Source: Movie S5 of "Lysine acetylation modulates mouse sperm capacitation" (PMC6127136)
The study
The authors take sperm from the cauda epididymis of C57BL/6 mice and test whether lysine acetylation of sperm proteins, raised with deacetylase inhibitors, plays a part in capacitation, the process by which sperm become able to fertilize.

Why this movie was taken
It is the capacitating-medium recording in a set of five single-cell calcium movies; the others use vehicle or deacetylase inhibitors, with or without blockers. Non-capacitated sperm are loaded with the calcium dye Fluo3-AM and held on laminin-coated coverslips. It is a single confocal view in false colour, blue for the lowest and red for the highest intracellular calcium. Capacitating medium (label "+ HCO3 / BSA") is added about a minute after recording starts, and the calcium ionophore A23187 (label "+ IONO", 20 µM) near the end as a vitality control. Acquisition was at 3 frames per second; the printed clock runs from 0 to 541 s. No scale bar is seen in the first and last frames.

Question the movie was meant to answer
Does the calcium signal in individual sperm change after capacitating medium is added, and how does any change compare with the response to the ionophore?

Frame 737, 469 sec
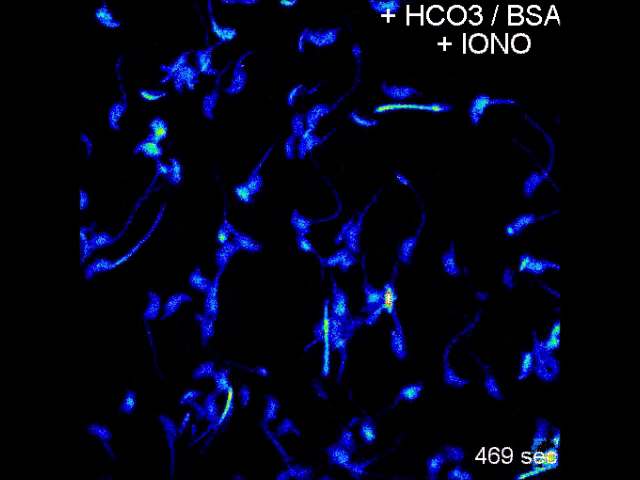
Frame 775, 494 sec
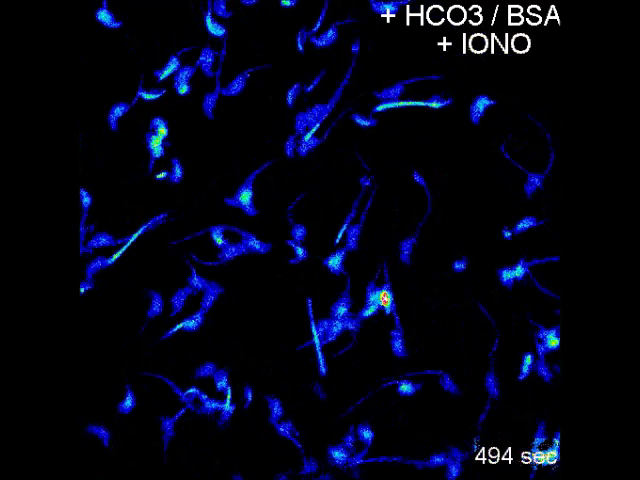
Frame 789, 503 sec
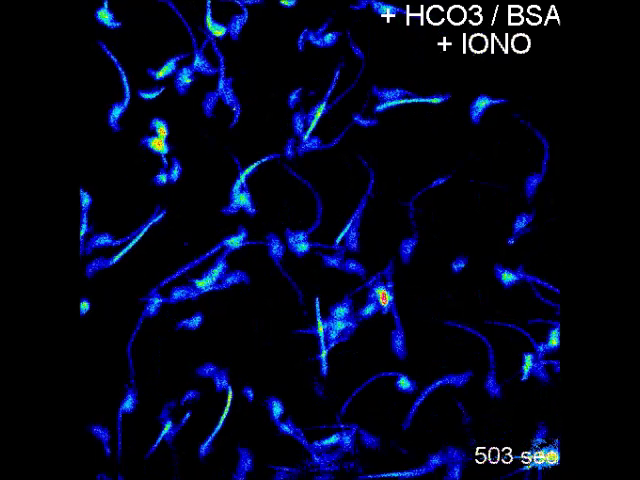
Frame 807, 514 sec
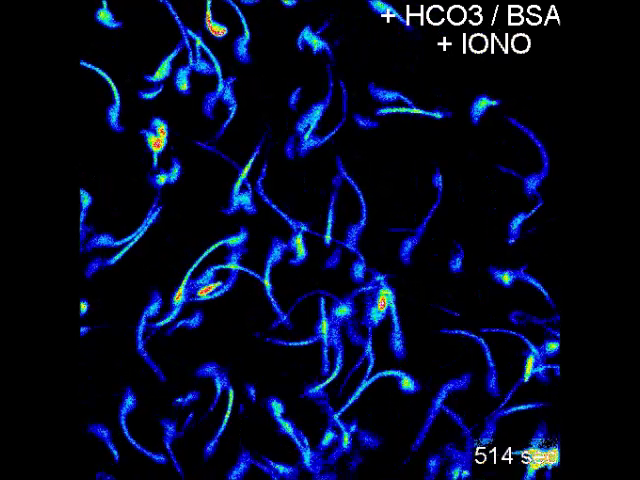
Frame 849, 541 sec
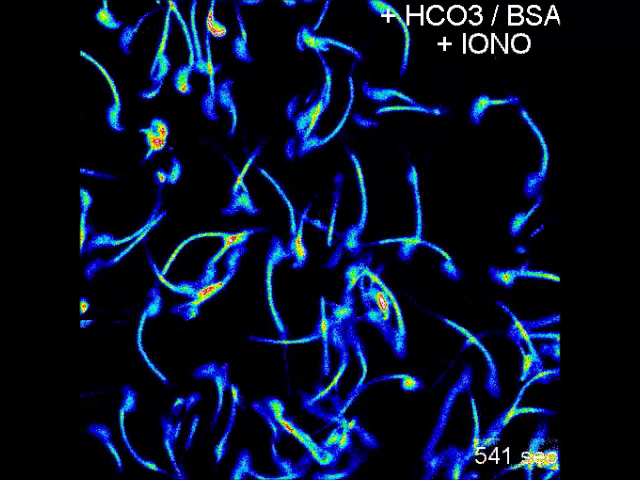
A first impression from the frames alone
Midpieces that lit in capacitating medium gain little or nothing from ionophore, while dim midpieces rise to about their level. Frames show: at 448 s these three midpieces are among the strongest. By 541 s the upper-right and lower-left ones are no brighter or dimmer, and the one below the saturated cell is little changed, while many previously faint midpieces have reached a similar or higher level. The summary noted only the upper-right one. Inference: responding midpieces may have already reached their ionophore ceiling, so the medium response would be close to all-or-none per cell rather than graded. Alternatives are dye loss, bleaching, depolarised mitochondria that can no longer take up calcium, or tilt.

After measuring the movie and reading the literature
Some already-bright sperm midpieces gain little from ionophore
In one movie, three of six sperm midpieces that were bright before the calcium ionophore ended no brighter while three rose, and the brightest was already fading beforehand, so the idea that they had all reached a maximum is not supported.

The first reader noticed that three midpieces bright in capacitating medium did not brighten with ionophore, while faint ones caught up. This is partly right. Ionophore is labelled at 459 s but acts visibly from 500 s. Of six pre-lit midpieces traced, three show no net gain whichever earlier frame is used: upper right, lower left and a left-hand streak. The one below the saturated cell is unchanged from its brighter frame but gains 41 from the last earlier one, with another tail crossing it. Two more rise, one by 69, overlapping a head. All 16 dim midpieces rise, by at least 30. Five of six pre-lit midpieces gain less than that from their peak, but only three of six from the last frame, so part of the effect is selection of peaks. Levels are colour ranks, not calcium.

The ceiling inference is not supported. The lower-left midpiece had reached about 185, was at 130 before ionophore acted and ended near 94. End levels range from 46 to 165, and the field was still rising when the film stopped.

What is seen is a rise and decline before ionophore in two of the three named cells. Lower left lights in head and midpiece within about two frames at 416 s. Upper right is a stiff rod from about 333 s and dims thereafter. Why they decline is untested: calcium recovery, dye leak, bleaching and tilt cannot be separated with one intensity dye in one plane and no viability marker. Tilt is visible in parts of both, and a nearby head drifts down over the same period.

Several measurements weaken a dye-loss reading. Three of 16 other heads are also flat, the lower-left head is steady from frame 703 to 849, and upper right recovers from 80 to 97 after ionophore.

Among the other movies, only S2 has a comparable midpiece, in one cell, without gain (154 to 161). One lit head in each of S3 and S4 falls near ionophore addition, but these are heads, and the S4 field dips at the same time.

The source text passages, Figure 6 and movie legends do not describe this. The nearest paper opened, PMC11560130, reports midpiece calcium transients with loss of motility. What remains new is small: three cells in one movie that do not gain with ionophore. Raw data, a viability dye and a ratiometric indicator would decide whether they cannot respond.

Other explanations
1. Ionophore ceiling, all-or-none response (the reader's inference), about 10%. For: S2 cell, 1 of 1, flat at a high level; many dim midpieces end near 80-100. Against: lower left was at 172-185 and ends at 80-94; 3 of 6 pre-lit midpieces rise from the last pre-ionophore frame; end levels of all 22 range 46-165; the field is still rising at the end.
2. Tilt or focus alone, about 20%. For: lower left out of plane at 484-494 s; right third of upper right vanishes after about 514 s. Against: the left part of upper right stays a continuous rod in the sampled frames while falling.
3. Bleaching or slow drift alone, about 10%. For: a nearby head also drifts, 58 -> 51 between frames 541 and 703, against 129 -> 110 for upper right, so the slow decline of that cell is not clearly different. Against: lower left falls within tens of seconds, and the brightest 3000 pixels stay level, 79 -> 83.
4. Depolarised mitochondria unable to take up calcium, about 5%; untested.
5. Display saturation: rejected. Pre-lit midpieces lie at 51-172 in the traced frames; 422 of 47,759 lit pixels are at 240 or more in frame 849.

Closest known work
Nearest: PMC11560130 (passages opened). Fluo4-loaded mouse sperm on coverslips: progesterone gives a transient midpiece calcium rise in most cells, followed by contraction; motility is lost after acrosomal exocytosis, which may be spontaneous; ionomycin gives a faster, sustained rise. Same: midpiece transients that decay, with loss of motility. Differs: stimulus and added membrane dye. Left as new: only the response of already-lit midpieces to ionophore, which I did not find in the passages read.
PMC7554638 (passages opened): Fluo3-loaded mouse sperm on laminin, about half of living cells respond to BSA. Same: a responding subset. Differs: head signal.
PMC9046242 and PMC5024339: opened; passages returned do not address this. PMC13648570: abstract only, mitochondrial calcium uptake in capacitation.

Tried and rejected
Fixed-box traces below the saturated cell rise to 142 but are contaminated by crossing tails, so sub-segments were used. Common end level: not supported. Display saturation: rejected by pixel count. Repeated frames: none found. Rank correlation of gain on pre-level: not used, biased by construction. The S3 field value jumps when the white label enters the box, so it was not used. Cells whose identity was uncertain were left untraced. An early-lit region used as a no-ionophore check fluctuated 70, 58, 86, 79, 92 and, containing several cells, was not decisive.

